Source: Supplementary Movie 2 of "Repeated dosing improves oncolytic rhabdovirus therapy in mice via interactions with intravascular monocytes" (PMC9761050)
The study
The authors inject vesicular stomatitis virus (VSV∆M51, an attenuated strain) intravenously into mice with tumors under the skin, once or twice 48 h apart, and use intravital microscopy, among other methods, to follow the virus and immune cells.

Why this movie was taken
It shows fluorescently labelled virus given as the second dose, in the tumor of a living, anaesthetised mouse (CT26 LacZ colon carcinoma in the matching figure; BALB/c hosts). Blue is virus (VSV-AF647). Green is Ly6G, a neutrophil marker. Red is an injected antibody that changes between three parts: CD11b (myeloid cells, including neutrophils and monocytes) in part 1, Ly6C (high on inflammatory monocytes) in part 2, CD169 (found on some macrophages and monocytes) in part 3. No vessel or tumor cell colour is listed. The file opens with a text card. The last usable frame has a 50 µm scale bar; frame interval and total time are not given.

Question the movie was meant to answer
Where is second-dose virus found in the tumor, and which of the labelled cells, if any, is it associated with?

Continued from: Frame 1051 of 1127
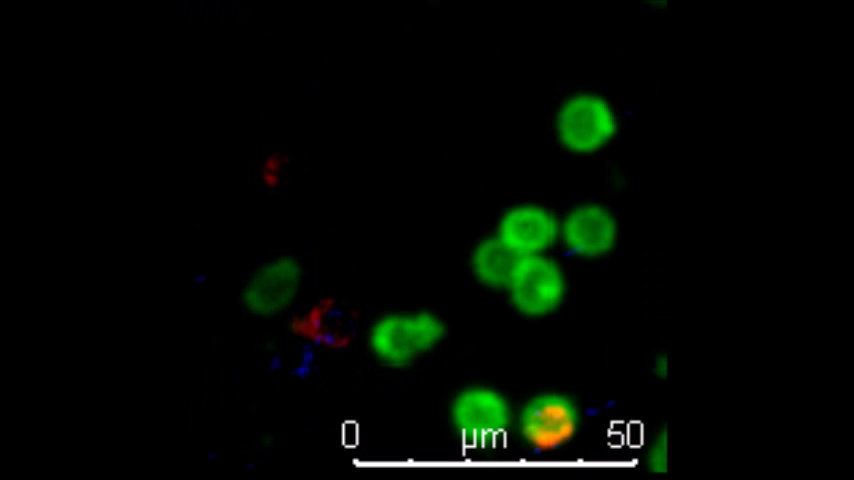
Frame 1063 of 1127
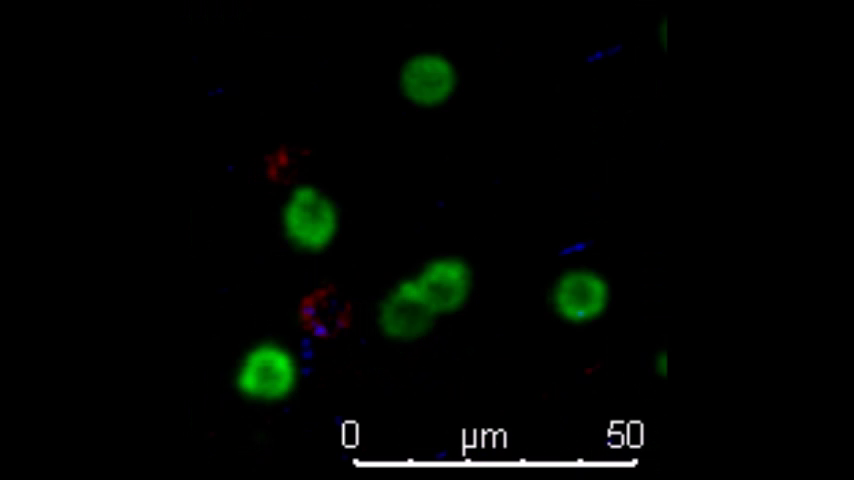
The neutrophils turn over almost completely, while the CD169-bearing cells stay attached. The crowd of round Ly6G-positive cells, including the one with patchy CD169, has gone by the next view and a different set follows. This probably reflects blood flow past cells held on the vessel wall. Elongated viral clumps, two of them parallel, also come and go, as flow along one axis would produce.

Even the two neutrophils that had lingered beside the more heavily loaded CD169 cell, one with a protrusion, are still there in the middle view but not recognizable in the last. A dimmer pair now lies near the place of the one with the protrusion. Their long stay therefore ended abruptly, perhaps by detachment into the flow, and neither left with visible virus.

The loaded cell shifts only about 2 µm and keeps virus around its dim centre. Its tapered CD169-rich side gives way to a patchy ring, so it has probably rounded up, though a focus change could contribute. A short chain of unmarked puncta beside it also persists, so that virus is probably anchored, perhaps to an unlabelled cell or membrane left behind.

A viral spot on a separate neutrophil appears in one view only, so capture there is unproven.

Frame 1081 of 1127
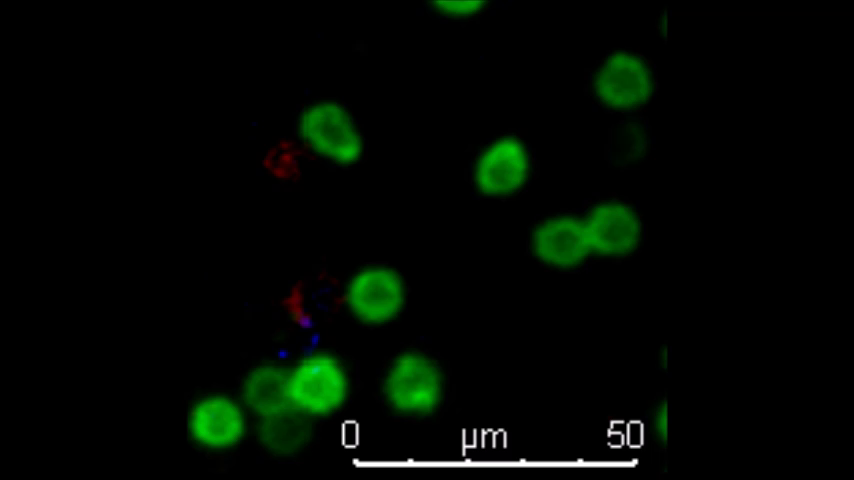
The neutrophils come through in bursts while the virus-bearing CD169 cell stays put. Only two Ly6G-positive cells remain clearly in one view, and about ten different ones fill the next. Turnover this fast fits blood flow better than crawling.

The more heavily loaded CD169 cell shifts only 2–3 µm and keeps puncta around its dim centre. Its CD169 fades to mainly one side, from bleaching, focus or regrouping of the protein. Neutrophils come up beside it twice without visibly taking virus. The other CD169 cell remains a small patch with no virus evident.

The unmarked chain of puncta stays at its edge but bends, as a flexible membrane tether might in flow. The viral spot now over a neutrophil lies where the chain's end lay in the preceding view, so overlap is likelier than capture.

A densely labelled viral ring about 8 µm across, without CD169 or Ly6G, appears in one view only, probably a passing aggregate or a virus-coated unlabelled cell.

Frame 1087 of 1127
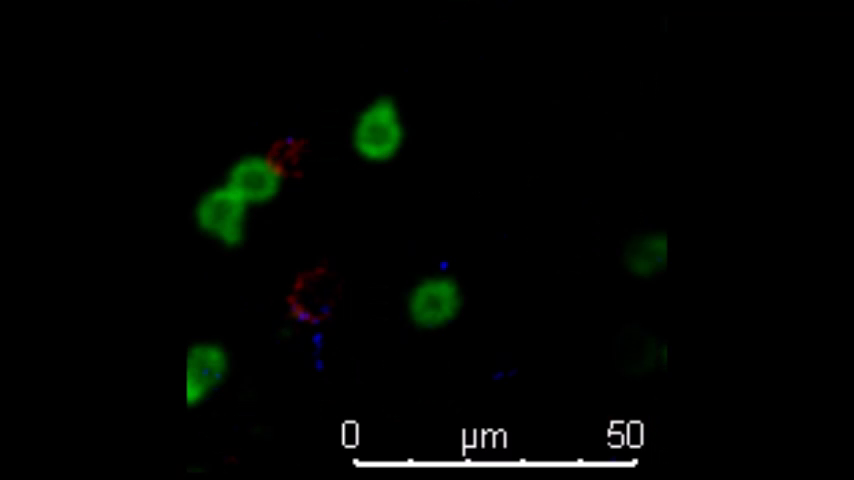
The more heavily loaded CD169-bearing cell holds its place and its VSV while the neutrophils around it turn over again: about ten are replaced by roughly half as many, mostly in new positions, as blood flow would produce. CD169 again traces most of a rim about 9 µm wide around the dim centre, so its earlier one-sidedness was mainly focus or regrouping and not bleaching. Virus now lies mostly along the lower rim, partly overlapping CD169, which fits binding at or just beneath the membrane.

The unmarked chain hangs from that side, straighter than before. Its far punctum remains near where a spot overlay a neutrophil, although that neutrophil has gone, which strengthens overlap over capture there.

The other CD169 cell shows a virus spot at its edge while a neutrophil touches it without visibly taking virus. Faint virus spots over another neutrophil could be attached or passing; this single view cannot tell.

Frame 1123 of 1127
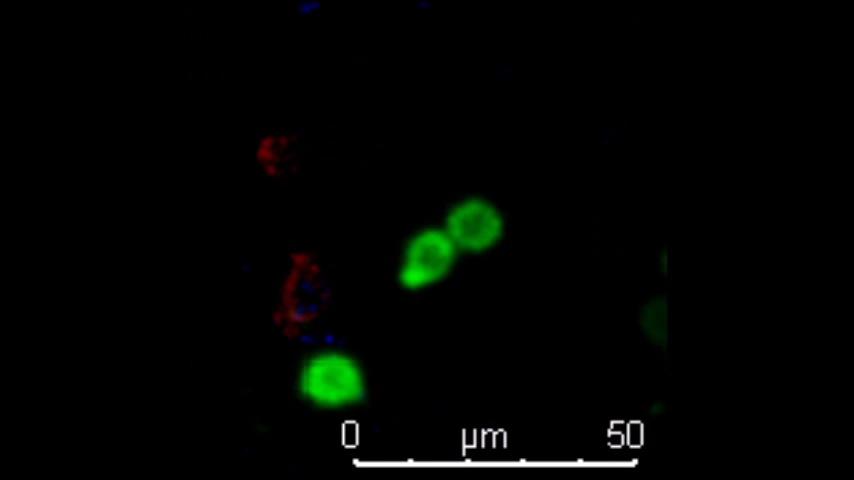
The more heavily loaded CD169-bearing cell stays anchored and keeps its VSV to the end, while the neutrophils around it are replaced in almost every view, from none close by to a crowd, as blood flow would produce. Its CD169 outline lengthens from about 9 to 14 µm, probably by spreading or extending short protrusions. Several puncta now lie inside that outline, which fits uptake, although virus on the membrane above or below could look the same. The unmarked chain swings from hanging straight to lying sideways beneath the cell, so it is probably a flexible tether.

The other CD169 cell also stays, but its edge spot is gone by the next view and none is evident at the end. That spot was probably a passing contact; because only a small part of the cell remains in the optical section, virus held elsewhere on or in it could be missed. One neutrophil carries a bright viral spot in a single view, too brief to prove capture.

Overall, lasting carriage favours Ly6G-negative myeloid cells, probably intravascular monocytes, with a neutrophil exception.

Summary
VSV injected into a tail vein reaches the tumor in blood, where leukocytes can bind it before cancer cells do. In part 1 (clock 0 to about 5:14), two arrested CD11b-bearing cells hold virus. One is loaded from the start; the other gains a first lasting spot within about half a minute, a second by about 2:48 and another at about 4:13, while larger clumps pass by. In part 2 (0 to about 10 min), a Ly6C-bearing, Ly6G-negative cell crawls about 15 µm by 8:01 and carries one compact viral mass with it; nearby neutrophils crawl without visibly gaining virus. In part 3 (frames 691–1123), a CD169-bearing, Ly6G-negative cell crawls with its load, then stays put while round neutrophils are replaced from view to view, probably by blood flow. It keeps virus to the end. A second CD169 cell shows small spots until about frame 991, then mostly leaves the optical section, so whether it lost them is unknown. Retention through movement indicates firm binding or uptake, but optical sections cannot separate these, and labelled particles do not report infection.

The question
The movie answers this partly. Second-dose virus lies on or in CD11b-bearing cells (frames 151–508), a Ly6C-bearing, Ly6G-negative cell (511–688) and CD169-bearing, Ly6G-negative cells (691–1123), as passing clumps, and in unmarked deposits. Lasting carriage favours monocytes, but one neutrophil moved with a viral clump (709–883) and a second showed puncta intermittently (721–787). Part 1 lists no Ly6G, so it cannot exclude neutrophils, and the three markers are never shown together on one cell. Passing virus, neutrophil turnover and the branching bands of part 2 suggest vessels with flowing blood, but no listed vessel label proves an intravascular location. With few, mostly preselected cells and no first-dose comparison here, "principally" is not established, nor is any effect of prior dosing.

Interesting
1. One neutrophil dragged a viral clump at its rear for 25–30 µm and then left the field with it (frames 709–883). Neutrophils may carry virus at the uropod and redistribute it. Attachment is fairly certain, its importance unknown. Count virus-bearing neutrophils across many fields, and recover them to test for infectious virus.

2. A neutrophil stayed beside the loaded CD169 cell, often pressed against it, from about frame 865 to 1057 without visibly taking virus, then was gone by the next view. Virus-bearing monocytes may hold neutrophils by adhesion, or the two may only share a sticky patch of vessel. The contact is certain, its cause a guess. Compare contact times for monocytes with and without virus, and block adhesion molecules.

3. A flexible chain of unmarked puncta stayed beside the loaded CD169 cell, hanging straight at frame 1087 and lying sideways at 1123. It could be virus on a membrane tether or on platelets. Its persistence is fairly sure, its identity a guess. Add membrane and platelet labels and image in three dimensions.

